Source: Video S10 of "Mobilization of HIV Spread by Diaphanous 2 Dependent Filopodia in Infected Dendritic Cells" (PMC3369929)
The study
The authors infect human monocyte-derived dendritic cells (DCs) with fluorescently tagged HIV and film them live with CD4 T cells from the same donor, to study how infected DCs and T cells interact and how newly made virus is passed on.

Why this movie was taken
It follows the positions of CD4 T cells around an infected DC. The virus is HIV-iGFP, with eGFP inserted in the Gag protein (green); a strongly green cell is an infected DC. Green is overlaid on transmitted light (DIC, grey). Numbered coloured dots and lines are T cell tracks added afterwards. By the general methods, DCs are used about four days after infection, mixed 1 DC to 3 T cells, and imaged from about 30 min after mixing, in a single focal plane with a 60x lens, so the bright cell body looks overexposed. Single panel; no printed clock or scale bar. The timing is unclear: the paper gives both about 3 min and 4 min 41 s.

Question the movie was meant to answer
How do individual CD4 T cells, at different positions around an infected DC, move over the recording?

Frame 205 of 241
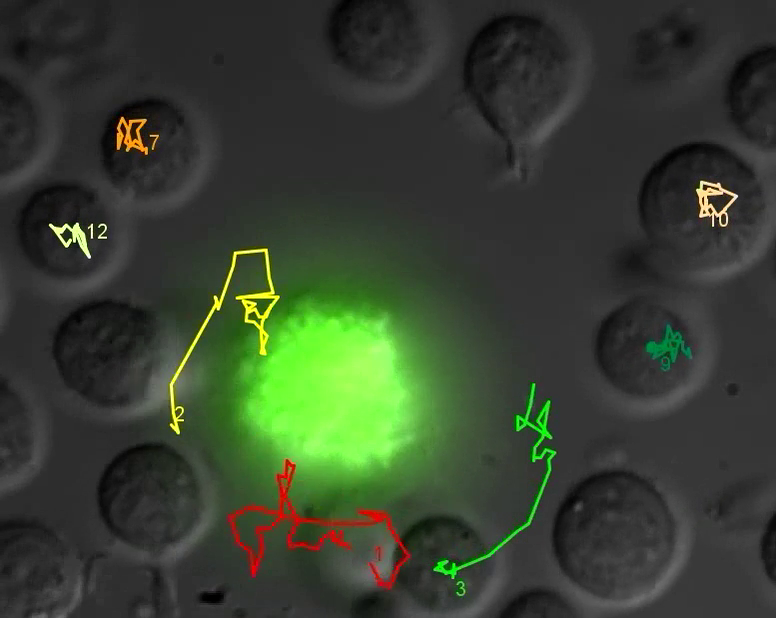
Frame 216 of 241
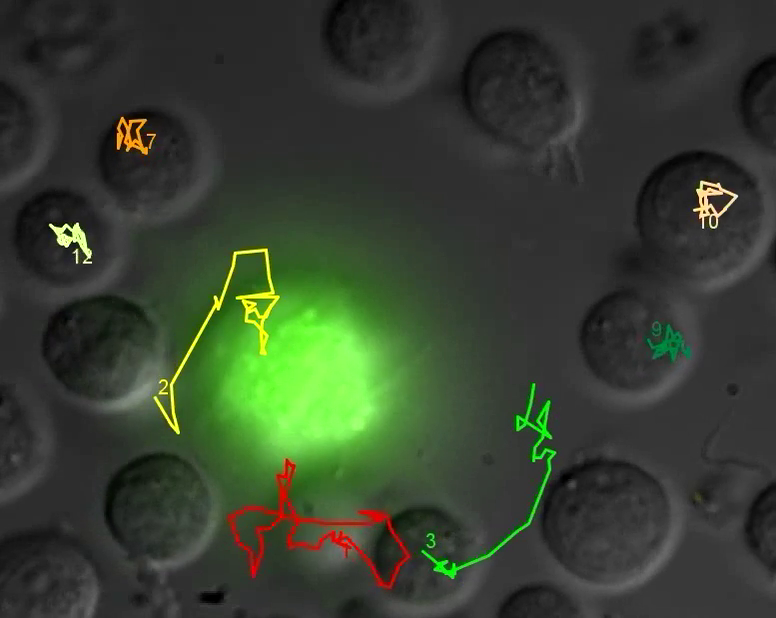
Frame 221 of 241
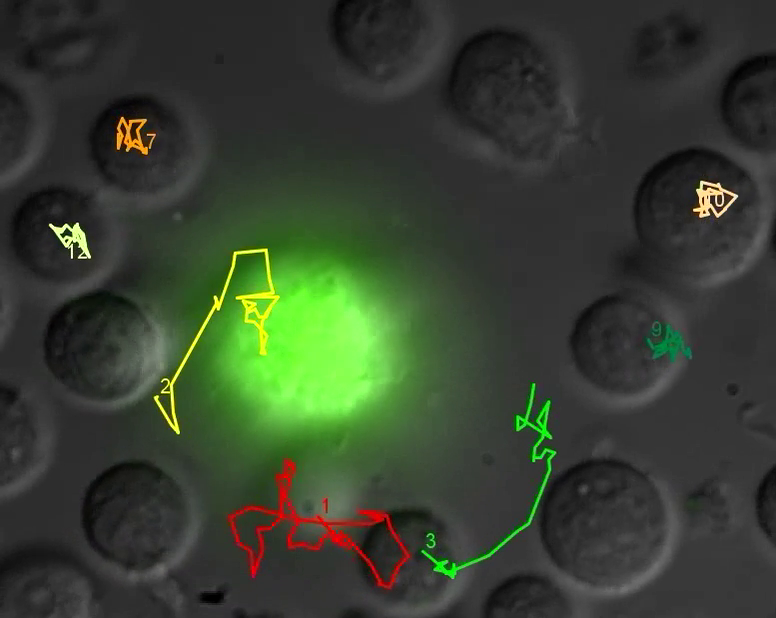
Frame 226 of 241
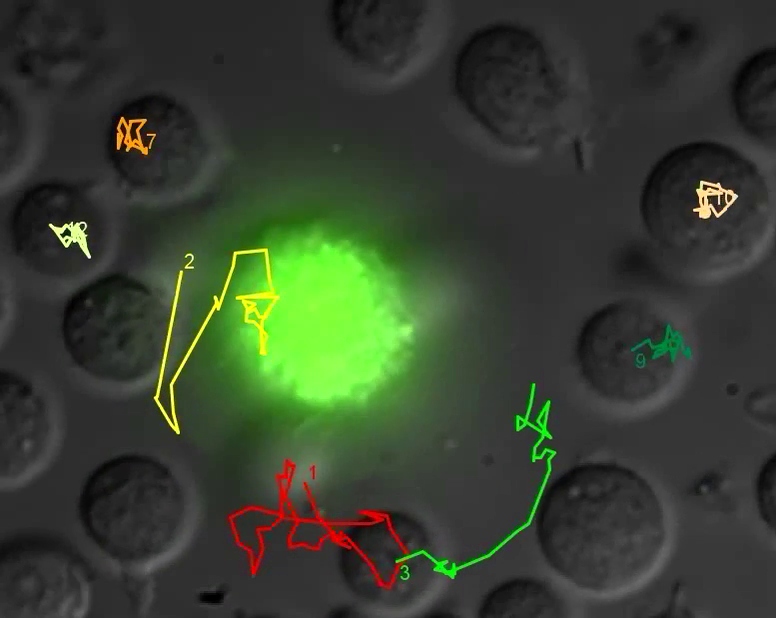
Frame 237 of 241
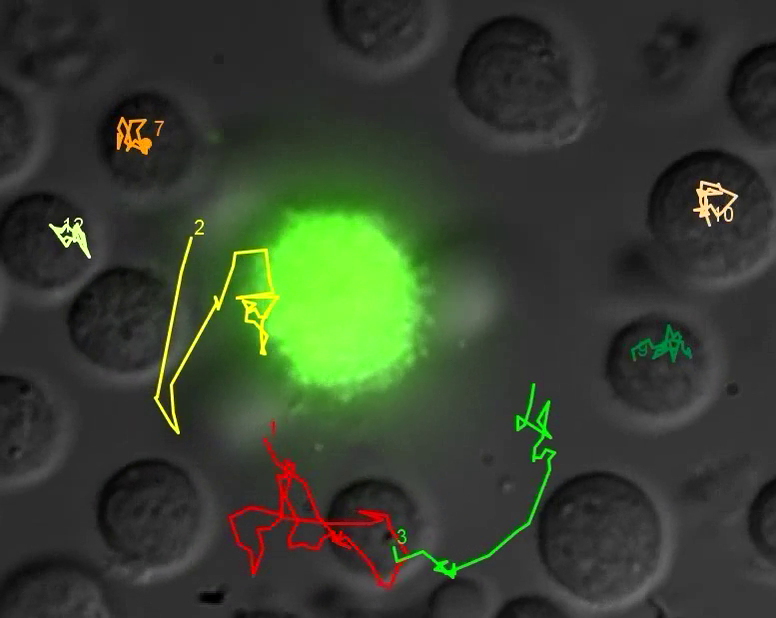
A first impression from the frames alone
Cell 9 makes a selective inward excursion while the DC is defocused, then partly returns. Seen: cell 9 hardly moves through about frame 205. It then shifts toward the DC by roughly a third of its diameter by 220-221 and drifts back out by 241. Cell 10 and the large cell below stay almost still over the inward phase. The excursion falls in the interval when the DC blurs and faint straight filaments show on that flank (213-221). The return overlaps the appearance of a pale blurred body between the DC and cell 9. Inference: a long filopodium too thin to resolve could pull a cell that is not touching the DC body and then release it. Local flow from the DC's abrupt move, crawling, or a push from the hidden body would look similar. The notes treat this mainly as drift; its timing and selectivity are unexplained.

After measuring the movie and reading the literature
A nearby T cell drifts inward and back
A T cell that does not touch the infected dendritic cell moves about half its own width towards it and most of the way back, starting before the dendritic cell moves or blurs; no connecting thread is seen, and similar-sized wanderings occur in most neighbouring cells, but its cause is untested.

T cell 9 sits apart from the infected dendritic cell (DC) and does move towards it and most of the way back. Whole-body circle fits give 49 px inward between frames 190 and 221, half its diameter, and 33 px back in x by 241. The printed track hides part of this. A fixed speck moves no more than 3 px, so the stage did not drift. This is one cell and one event.

The timing in the note is wrong. Cell 9 starts at 192-195 and has covered more than half its inward path by 205. The DC barely moves until about 200 and blurs at 201-207. Movement or blur of the DC therefore did not start it.

Selectivity is mixed. Neighbours are not still: the big lower cell moves 22 px the same way. Yet shared motion explains only 12-17 of the 49 px, and the return exceeds every earlier 16-frame residual of cell 9. Set against other cells, though, it is ordinary: inward residuals this size occur in 5 or 6 of 6 others, and as an out-and-back movement cell 9 ranks second of 7. The strongest result against plain drift is that from 201 cell 9 follows the DC in x almost one to one, while none of the other six does. It does not follow in y. That window was picked after seeing the event.

I looked for a filopodium. The filter that shows a straight filament on the DC flank at 209-218 shows none reaching cell 9. That filament comes after most of the inward movement, ends well short and points elsewhere. A green tip sweeps into the gap at 190-194 but is last seen 67 px from the cell. In Video S9, the same recording, another tip lingered closer at 94-103 without a comparable inward movement, and others reached the rim only at 216-228. The pale body appears about 226, too late for the inward phase. Threads out of focus would be missed, so a pull is weakened, not excluded.

The source paper marks cell 9 as little contacted (Fig 3E), and one 'untethered' trace rising late to about 4.7 um in Fig 3F matches cell 9 alone among those marked (identity inferred). I read the event as drift of a loosely settled cell at the upper end of the usual range, probably plotted already as control movement. Cause is untested: beads, a membrane label and z-stacks are needed. It is a caution that an 'untethered' cell here shifted about 5 um.

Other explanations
1. Unresolved filopodial pull and release, about 18%. FOR: a green tip sweeps into the gap at 190-194, just as cell 9 starts inward; x then follows the DC nearly one to one in 1 of 7 cells; the source paper reports filopodia moving T cells. AGAINST: that tip is last seen 67 px (about 5.5 um) short of the cell edge, and nothing clear is in the gap at 195-203. The visible filament appears about 207-209, after more than half the inward path; at 218 it ends near a dot 117 px short of the cell and points about 40 degrees up against about 10 for cell 9 (angles by eye). Tips 128 (216-219) and 133 (224-228) in S9 pass the lower rim late. Tip 39 (94-103), about 36 px from the edge by eye, was not followed by a comparable inward movement.
2. Crawling or rocking of the T cell, about 12%. FOR: early onset, mostly individual. AGAINST: outline stays round, radius 48.5-50.5 px in the frames printed for 190-241.
3. Flow from the moving DC, about 10%. Cannot start it (timing); could act from 201. AGAINST: 5 of 6 other cells have slopes of 0.20 or below, some negative; only L (0.48) resembles it.
4. Push from the pale body, about 4%: it appears about 226, so only the return is open to it.
5. Tracking, stage or focus artefact, about 1%: masked overlay, static speck, same movement by eye in separately encoded S9.

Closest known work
PMC3369929 (source, opened) is the nearest. Same: same cell and field, excursion probably plotted as untethered movement, and filopodial pulling reported for other T cells. Left as new: only the early onset and the one-to-one x following in one cell, neither with a known cause.
PMC4652184 (opened, passages only): Slit2N reduces dendritic cell filopodia and HIV transmission; the passages read show no pulling of a non-touching T cell.
PMC3791455 (not opened, abstract seen): macrophage filopodia hold bacteria and a lamellipodium lifts them; related capture, different target.
PMC6689027 (not opened, abstract seen): pulling forces on filopodia through beads; different cells.
Four searches gave nothing closer.

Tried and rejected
Printed track: lags the body. First circle seeds for cell 10 were off and were corrected. Automatic counting of green puncta near cell 9 was fired by halo rims and debris in 41 of 46 early frames; only tips checked by eye are used. A dot right of cell 9 as stage reference and the S3 DC template track (minimum match 0.26) were unreliable and are not used. Lag analysis gave no lead of DC over cell 9. My first account leaned on shared flow; testing every cell as target and every cell's x following showed shared flow is a minor part, so that claim was narrowed and the link rival raised. The following test used a window chosen after seeing the event.

